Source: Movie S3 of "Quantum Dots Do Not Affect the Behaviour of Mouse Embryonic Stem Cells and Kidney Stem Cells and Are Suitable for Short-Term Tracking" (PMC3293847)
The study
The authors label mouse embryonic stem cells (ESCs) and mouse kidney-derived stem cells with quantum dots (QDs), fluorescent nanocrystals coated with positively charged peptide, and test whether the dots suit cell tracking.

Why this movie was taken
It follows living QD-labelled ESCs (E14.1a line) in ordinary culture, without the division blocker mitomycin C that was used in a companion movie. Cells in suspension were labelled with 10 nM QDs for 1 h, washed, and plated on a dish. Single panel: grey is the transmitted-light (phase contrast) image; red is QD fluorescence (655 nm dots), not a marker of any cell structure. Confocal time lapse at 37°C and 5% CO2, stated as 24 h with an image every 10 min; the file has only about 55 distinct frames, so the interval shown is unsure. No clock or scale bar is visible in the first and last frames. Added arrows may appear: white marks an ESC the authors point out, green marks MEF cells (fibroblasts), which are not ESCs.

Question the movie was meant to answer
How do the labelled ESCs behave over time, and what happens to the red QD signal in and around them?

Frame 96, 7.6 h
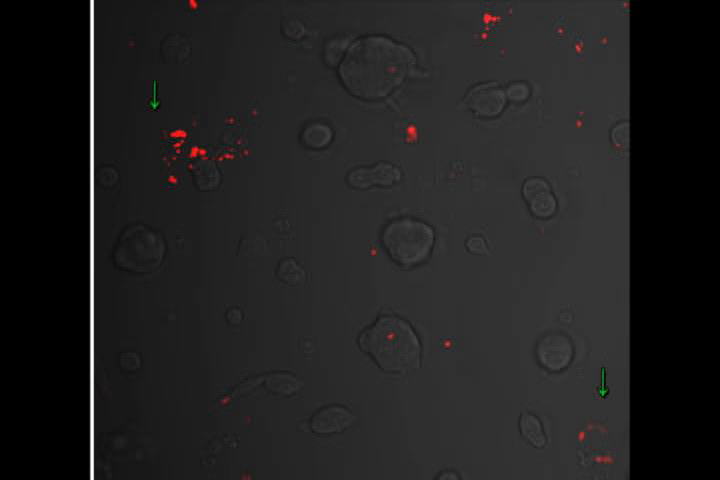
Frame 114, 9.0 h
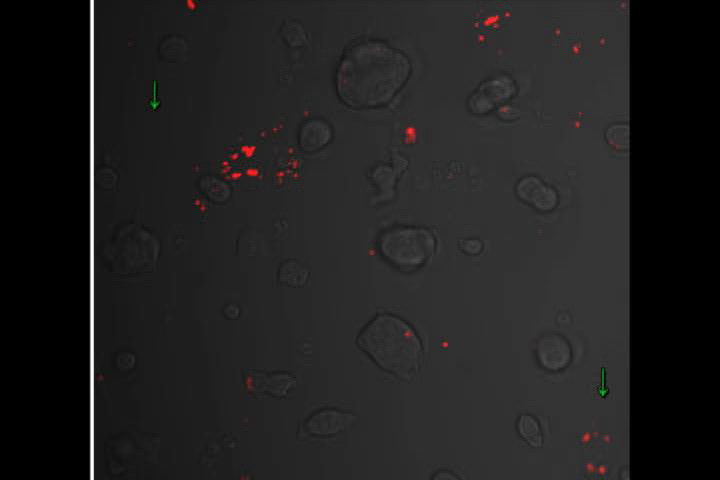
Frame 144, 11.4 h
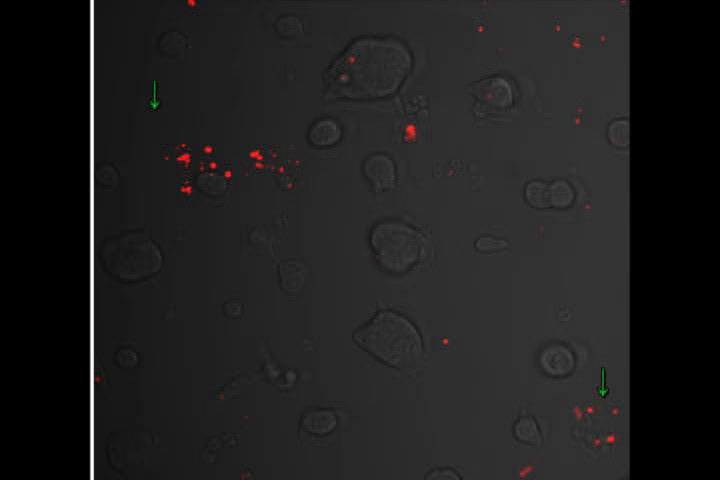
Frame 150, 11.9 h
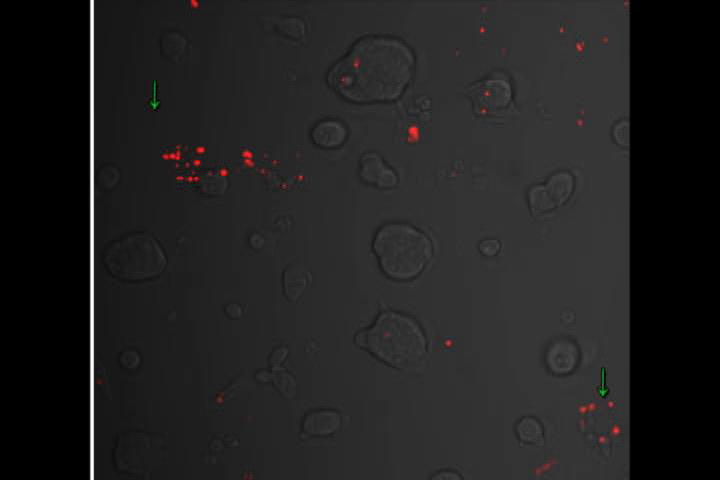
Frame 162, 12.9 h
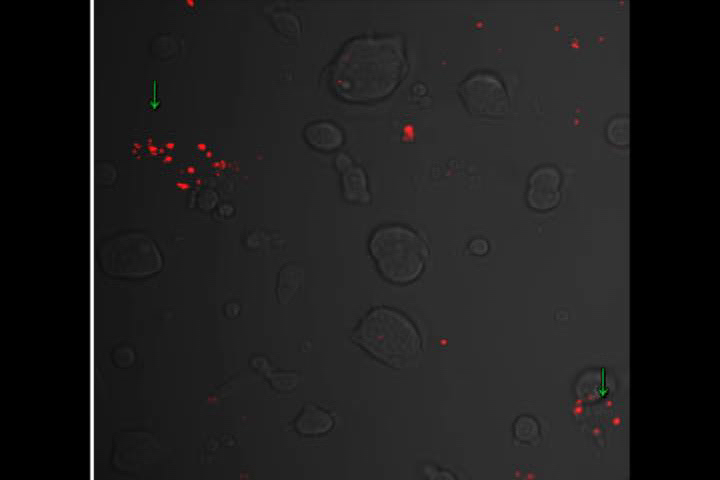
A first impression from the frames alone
An isolated ESC doublet appears to rotate persistently in one direction before it breaks into blebs. Frames: the line joining the two lobes leans to one side of vertical near 6.2 h and is upright near 7 h. It leans the other way at 8.2-9.6 h, lies flat at 10.2-11.4 h, tilts on past flat at 11.9 h and is upright again at 12.9-13.4 h. By 14.4 h the lobes are side by side again. Read in order, this is about half a turn or more with the same sense throughout, while nearby cells and dish dots hold position. Before 6 h the axis only wobbles. My notes recorded only separate changes ('pivots', 'rounds into two even lobes'). Established: doublets of some epithelial cells rotate coherently when contractile cortices and an adhesive interface break symmetry together. Inference: two weakly dish-bound ESCs coupled by E-cadherin may do the same. The four-lobed blebbing at 14.9 h would then be the moment the coupled cortex loses that order. The doublet has no lasting label, so individual lobes cannot be followed.

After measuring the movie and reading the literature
A stem cell pair turns before it blebs
One two-lobed body of mouse embryonic stem cells turned about three-quarters of a circle, mostly in one direction, before blebbing, but a single case without cell markers cannot show whether the cells drove the turn or a loosely held body drifted round.

What is missing comes first: no nuclear or membrane label, no passive baseline, no inhibitor, and one case. Of two clearly bilobed pairs that could be measured in this movie, one turned and one only wobbled while bilobed. Neither of two other movies opened offered a fair pair.

In that one body the turn is real, and larger than the first reader thought. From 6.2 to 14.4 h its long axis swept about 260 degrees counter-clockwise, by outline and by a separate two-disc fit. Steps between successive images stayed below about 41 degrees, so the path is unambiguous unless larger turns fell between images. Neighbours viewed did not turn with it.

The turn was not uniform. Four or five of 18 steps went backwards, the axis stalled near 8-10 h, there was no net turn from 3.0 to 6.2 h, and successive steps were uncorrelated. Random signs on the same steps give so large a turn with p of 0.003 in the chosen window and 0.016 for the range of the whole path. The body was picked because it seemed to turn, so the true strength is weaker.

The body is not unlabelled. Dim quantum-dot spots come and go. Off-centre spots lie at the bottom at 4.4-6.6 h, right at 10.0 h and top at 13.4 h, as turning predicts; but other images show spots in both lobes, centrally, or not at all. Lobes retracting and re-forming stays possible, since a neighbour repeatedly changes between round and bilobed. That the lobes are two sister cells is also unproved: a single spread outline became bilobed at 2.5-3 h at constant area.

The cause is untested. Active rotation of adhering pairs is established elsewhere, reviewed in PMC10259515. But a free body of this likely size would be turned by thermal motion alone by 24-71 degrees between images (radius assumed), more than the 22 degrees seen. A loosely tethered pair with a lucky run of signs would suffice. Blebbing afterwards is only a sequence in time; other bodies here bleb without it.

The source paper does not mention turning; Figures 4 and S1 show nothing of it. Paired human ESCs have been analysed as diffusive walkers, with no rotation found by keyword.

Verdict: real turning of one body, mechanism unknown, at most a new case of a known behaviour. Nuclear-labelled pairs imaged every few minutes beside fixed doublets would decide.

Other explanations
1. PASSIVE DRIFT. For: a free sphere of 8-12 um radius at 37 C should turn by 24-43 deg rms in 10 min and 38-71 deg in 27 min (calculation; radius assumed, no scale bar); measured rms step is 21-22 deg, so no motor is needed. Against: predicts no preferred sense; p 0.003-0.016, weakened by selection. About 40%.

2. LOBES RETRACT AND RE-FORM. For: a neighbour (d3) switches between round and bilobed several times at 2.5-11 h; shape loosens in the focus body at 11.9-12.9 h; spots are sometimes central or in both lobes. Against: two lobes through 25 images, small steps, two late spot sightings at the predicted end. About 15-20%.

3. MEASUREMENT ARTEFACT. For: false half-turn on a cell that does not turn. Against: in the focus body outline, two-disc fit and eye agree. Under 5%.

4. STAGE DRIFT OR SPLICED FRAMES. Neighbours viewed do not turn with it. Under 2%.

5. PULL BY A NEIGHBOUR. By eye none touches it between 6.2 and 14.4 h; a thin process below resolution is not excluded. Under 5%.

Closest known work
NEAREST BEHAVIOUR: PMC10259515 (opened by passages): zebrafish sibling hair-cell pairs rotate up to 180 deg, persistently but with wobble; it reviews pair rotation in vitro (Brangwynne 2000, Huang 2005, Leong 2013, cited there, not opened) as needing motility, adhesion and confinement. Same: two coupled cells turning about their centre, with wobble. Differs: many tracked, confined pairs; here 1 unlabelled-membrane ESC body on an open dish. Left as new: only the cell type and lack of obvious confinement, and only if the turn is active.
NEAREST SYSTEM: PMC5428844 (opened by keywords; abstract): single and paired hESCs migrate as a diffusive random walk for at least 7 h. The words rotat, axis, angle, stretch returned no report of pair rotation. Its diffusive result is in line with the passive rival here.
PMC9943890 (opened by keywords; abstract): rotation of freely expanding T84 colonies; no match for pairs or doublets.
PMC6414319 (opened by passages): dynamic and apoptotic blebbing of freshly plated hESC; bears on the ending only.
PMC9803321 (opened by passages): model doublet expected to settle with no cortical flow.
PMC4110749 (abstract only): hESC time-lapse, movement and death after division.
MDCK doublet rotation is from memory only; search 22 did not find it.

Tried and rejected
First segmentation failed on a threshold, replaced by a check and cross-checked by two-disc fit. Neck-based lobe sizes were unstable, the neck often falling at the search limit, so lobe size was not used for identity. Automatic axis tracks of neighbours were unreliable near round shapes and gave one shown false half-turn; another large net turn (+218 deg at 315,135) was not resolved by eye, so it counts neither way. The second pair was used only while elongated. S4's right-hand cluster changes members and its contours merge with arrows and neighbours. S1 KSCs spread and move singly.

